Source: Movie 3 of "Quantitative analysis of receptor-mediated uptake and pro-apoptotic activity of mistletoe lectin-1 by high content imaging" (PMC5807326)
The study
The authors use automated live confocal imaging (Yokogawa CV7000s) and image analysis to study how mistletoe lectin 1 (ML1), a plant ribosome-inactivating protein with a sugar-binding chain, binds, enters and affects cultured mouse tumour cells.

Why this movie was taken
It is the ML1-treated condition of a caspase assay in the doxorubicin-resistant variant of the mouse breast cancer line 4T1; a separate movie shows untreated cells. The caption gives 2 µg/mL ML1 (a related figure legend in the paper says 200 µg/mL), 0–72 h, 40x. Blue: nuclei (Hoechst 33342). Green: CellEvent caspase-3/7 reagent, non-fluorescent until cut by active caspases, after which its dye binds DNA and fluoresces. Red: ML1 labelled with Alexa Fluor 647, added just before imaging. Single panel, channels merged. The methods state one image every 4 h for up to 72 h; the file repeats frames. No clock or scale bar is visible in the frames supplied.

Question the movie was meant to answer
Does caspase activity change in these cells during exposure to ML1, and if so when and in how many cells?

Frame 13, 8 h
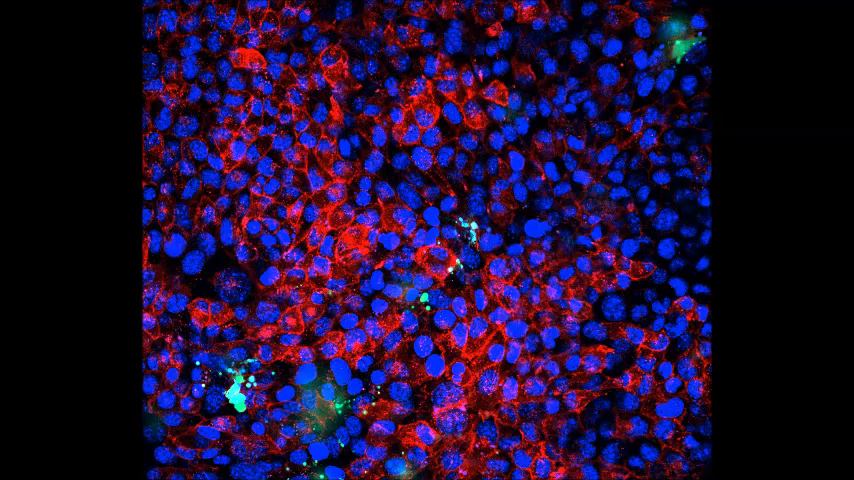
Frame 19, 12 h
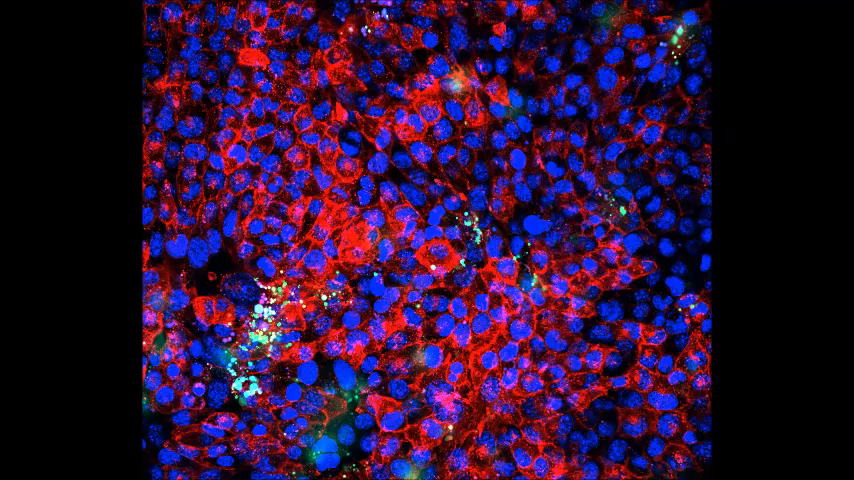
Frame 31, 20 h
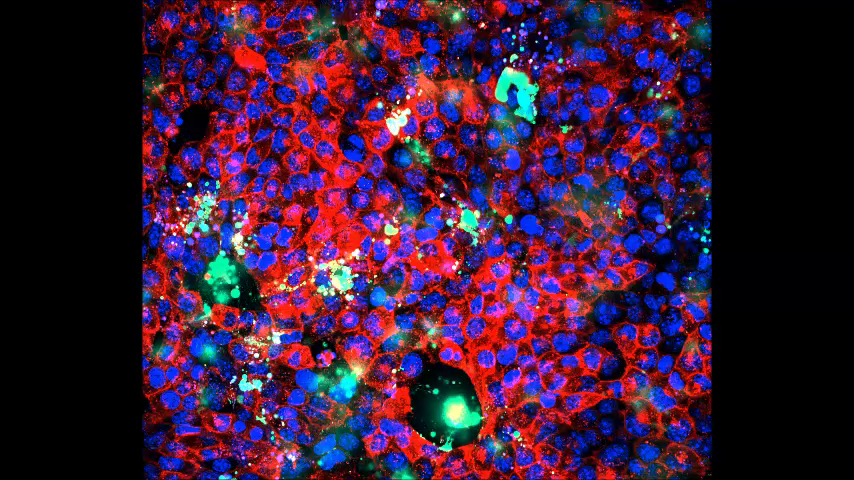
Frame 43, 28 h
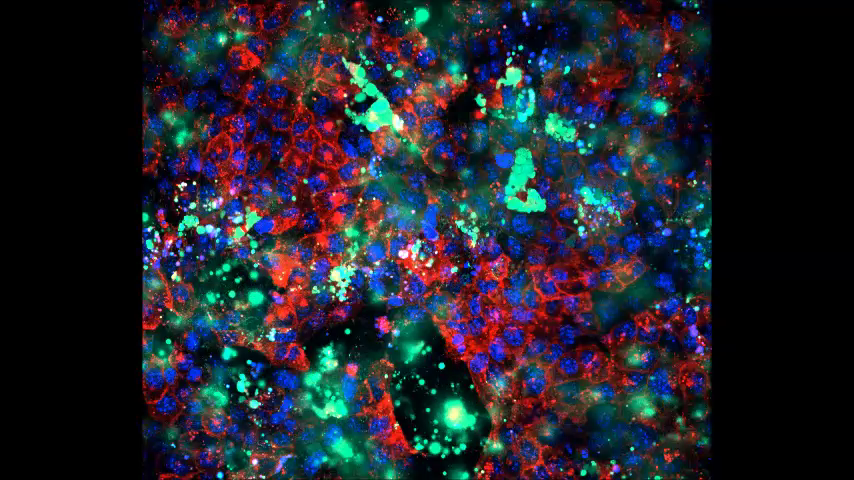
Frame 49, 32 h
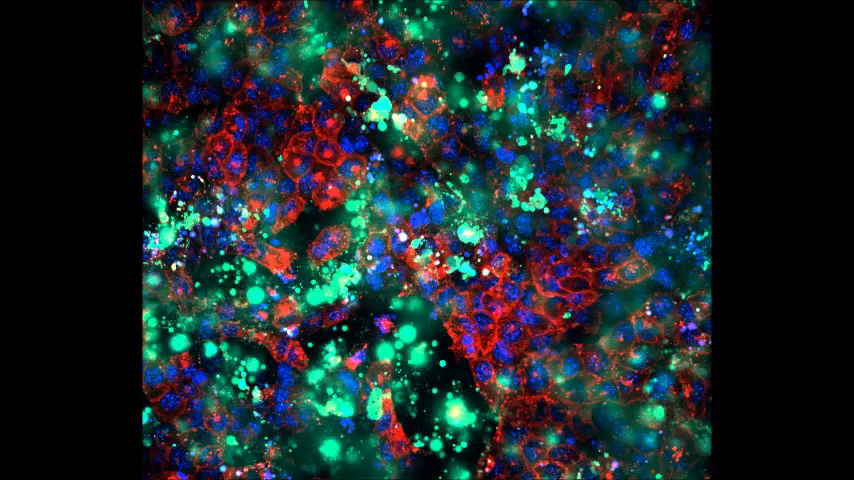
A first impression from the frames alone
The dominant form of death appears to change with time. At 8 to 28 h most deaths look like clusters of small reporter- and Hoechst-positive bodies, classic apoptotic fragmentation. From about 28 to 36 h large smooth reporter-positive spheres dominate, often with little Hoechst or ML1. From 44 h compact Hoechst- and ML1-rich remnants with little reporter join them. Inference: cells dying late, after long translation arrest, may lack short-lived proteins needed for orderly fragmentation and end by swelling or lysis. It could also be one pathway seen at different ages, with small bodies later swelling.

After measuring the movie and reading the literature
Debris shifts from small bodies to large balls
In toxin-treated tumour cells, large glowing balls come to make up more of the death debris after about a day, but untreated cells show the same shift, so the movie gives no reason to think the toxin changes how late cells die.

Dying cells can break into small fragments or swell into large sacs. The first reader saw treated 4T1-Res debris move from the first to the second and proposed that cells dying late, after long loss of protein synthesis, cannot fragment properly.

What cannot be tested comes first. There is no membrane dye, caspase inhibitor or measure of translation, and images are 3-4 h apart. Rupture, cause and the order of events within one cell are untested. There is one treated and one untreated 4T1-Res field.

The debris does shift. Among newly appearing objects, large round ones rise from 34-40% to 56-61% of measured area between 20-28 h and 32-48 h at three thresholds. By number they never dominate: 22 of 429, then 61 of 738, a weak rise that fails at one threshold. Spheres already exist at 16-24 h in two cleared gaps, and their lack of Hoechst holds only near 28-36 h.

The decisive comparison is the untreated field. There, new large objects rise from 12 of 593 to 35 of 429, and the two fields do not differ at 32-48 h. ML1 is therefore not needed for the shift. Treated cells give many more spheres overall as the layer dies and have a higher share at 20-28 h at two thresholds, so an effect on amount remains possible.

Of the reader's two refuters, fragments growing into spheres was not seen, though few bodies could be tracked. The same order without treatment was seen.

Sparser ML1-treated CT26 cells show single deaths. Of 10 scorable deaths at 36-60 h, 5 formed a large sac, 2 were bleb clusters and 3 were compact with blebs or lobes; different forms occur in one image at 57 h. This argues against a clean switch, but the earliest of the ten was a bleb cluster, and ten cannot exclude a trend. I first read these cells as rounding or blebbing and then ballooning; that dark stage was visible in only 3 of 12, so I withdraw it as a general sequence.

Ordinary mixed death, drifting during culture, is the best reading at about 60%. A shared focus change remains possible because both wells step up at 32 h.

The paper plots percentages and does not discuss form. Nearest is diphtheria toxin, which causes blebbing followed by secondary necrosis in HeLa. What is left as new is a modest debris drift that also occurs without toxin. A few remnants that lit up late (3 of 7 hand-picked sites) are a lead only.

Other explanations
1. Late deaths lyse because translation arrest removed short-lived proteins (first reader): about 8%. For: more spheres in total with ML1 (63 versus 16 at 40 h); CT26's earliest whole-cell death is a bleb cluster. Against: same shift untreated; bleb-rich CT26 deaths still occur at 57-60 h. Translation itself unmeasured.
2. Early small bodies swell into spheres: about 5%. Against: tracked bodies did not grow (ratios 0.83-0.93), but only 3-6 tracks per start time.
3. Build-up of stable spheres only: about 10%. Persistence is high (56-84% of green pixels still green from 36 h, chance 24-35%). Against: new objects also shift in area.
4. Focus or plane change, or corpses settling into view: about 12%. For: both wells step up at 32 h and ML1 red falls abruptly at 24-28 h. Against: new big objects were not on brighter earlier haze (percentile 0.2-0.6), but that test excluded overlaps.
5. Segmentation or display: about 5%. For: the number-based rise fails at the lowest threshold in both fields. Against: area share rises at all three.

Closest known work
Nearest: PMC12697764 (opened). Diphtheria toxin, also a protein-synthesis inhibitor, in HeLa: shrinkage and blebbing, annexin V from 8 h, permeability 34% at 24 h and 92% at 48 h; prevented by caspase inhibitors and BAX/BAK loss, GSDME not required. Same: translation-blocking toxin with apoptosis then secondary necrosis over similar hours. Differs: measured with permeability dyes; no drift in debris size. Left as new here: only the debris-size drift in 4T1-Res, which occurs without toxin as well.
PMC5216131 (opened): with DFNA5/GSDME, blebbing cells balloon; without it, small apoptotic bodies. Same two morphologies; different cells and triggers.
PMC6468687 (opened): ricin/abrin time-lapse: rounding, blebbing, late-apoptotic cells; no shift in the passages read.
PMC2377150 (opened): recombinant mistletoe lectin, annexin V and PI; no morphological shift in the passages read.
PMC13430939 (opened): treats GSDME as methylated and restores it in 4T1; caution against assuming GSDME here.
PMC6288192 (search abstract only): GSDME does not limit apoptotic disassembly in Jurkat and THP-1.

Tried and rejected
Claim that single CT26 cells round up or bleb dark and then balloon: seen in only 3 of 12, dropped as a general statement. Hand-picked CT26 deaths replaced by an automatic onset list; 13 of its 41 detections were not displayed and many detections are loose pieces or edge cells. Location explanation dropped: reversed at 28 h, absent at 32-36 h. Raw blue/green ratio as Hoechst measure. Automatic remnant count picks the intact layer. Body tracking too sparse. Prior-haze test selected against overlap. GSDME as driver not adopted. Six of the seven paper searches sought this shift or its mechanism and none found a mistletoe-lectin report; the search reads titles and abstracts only.

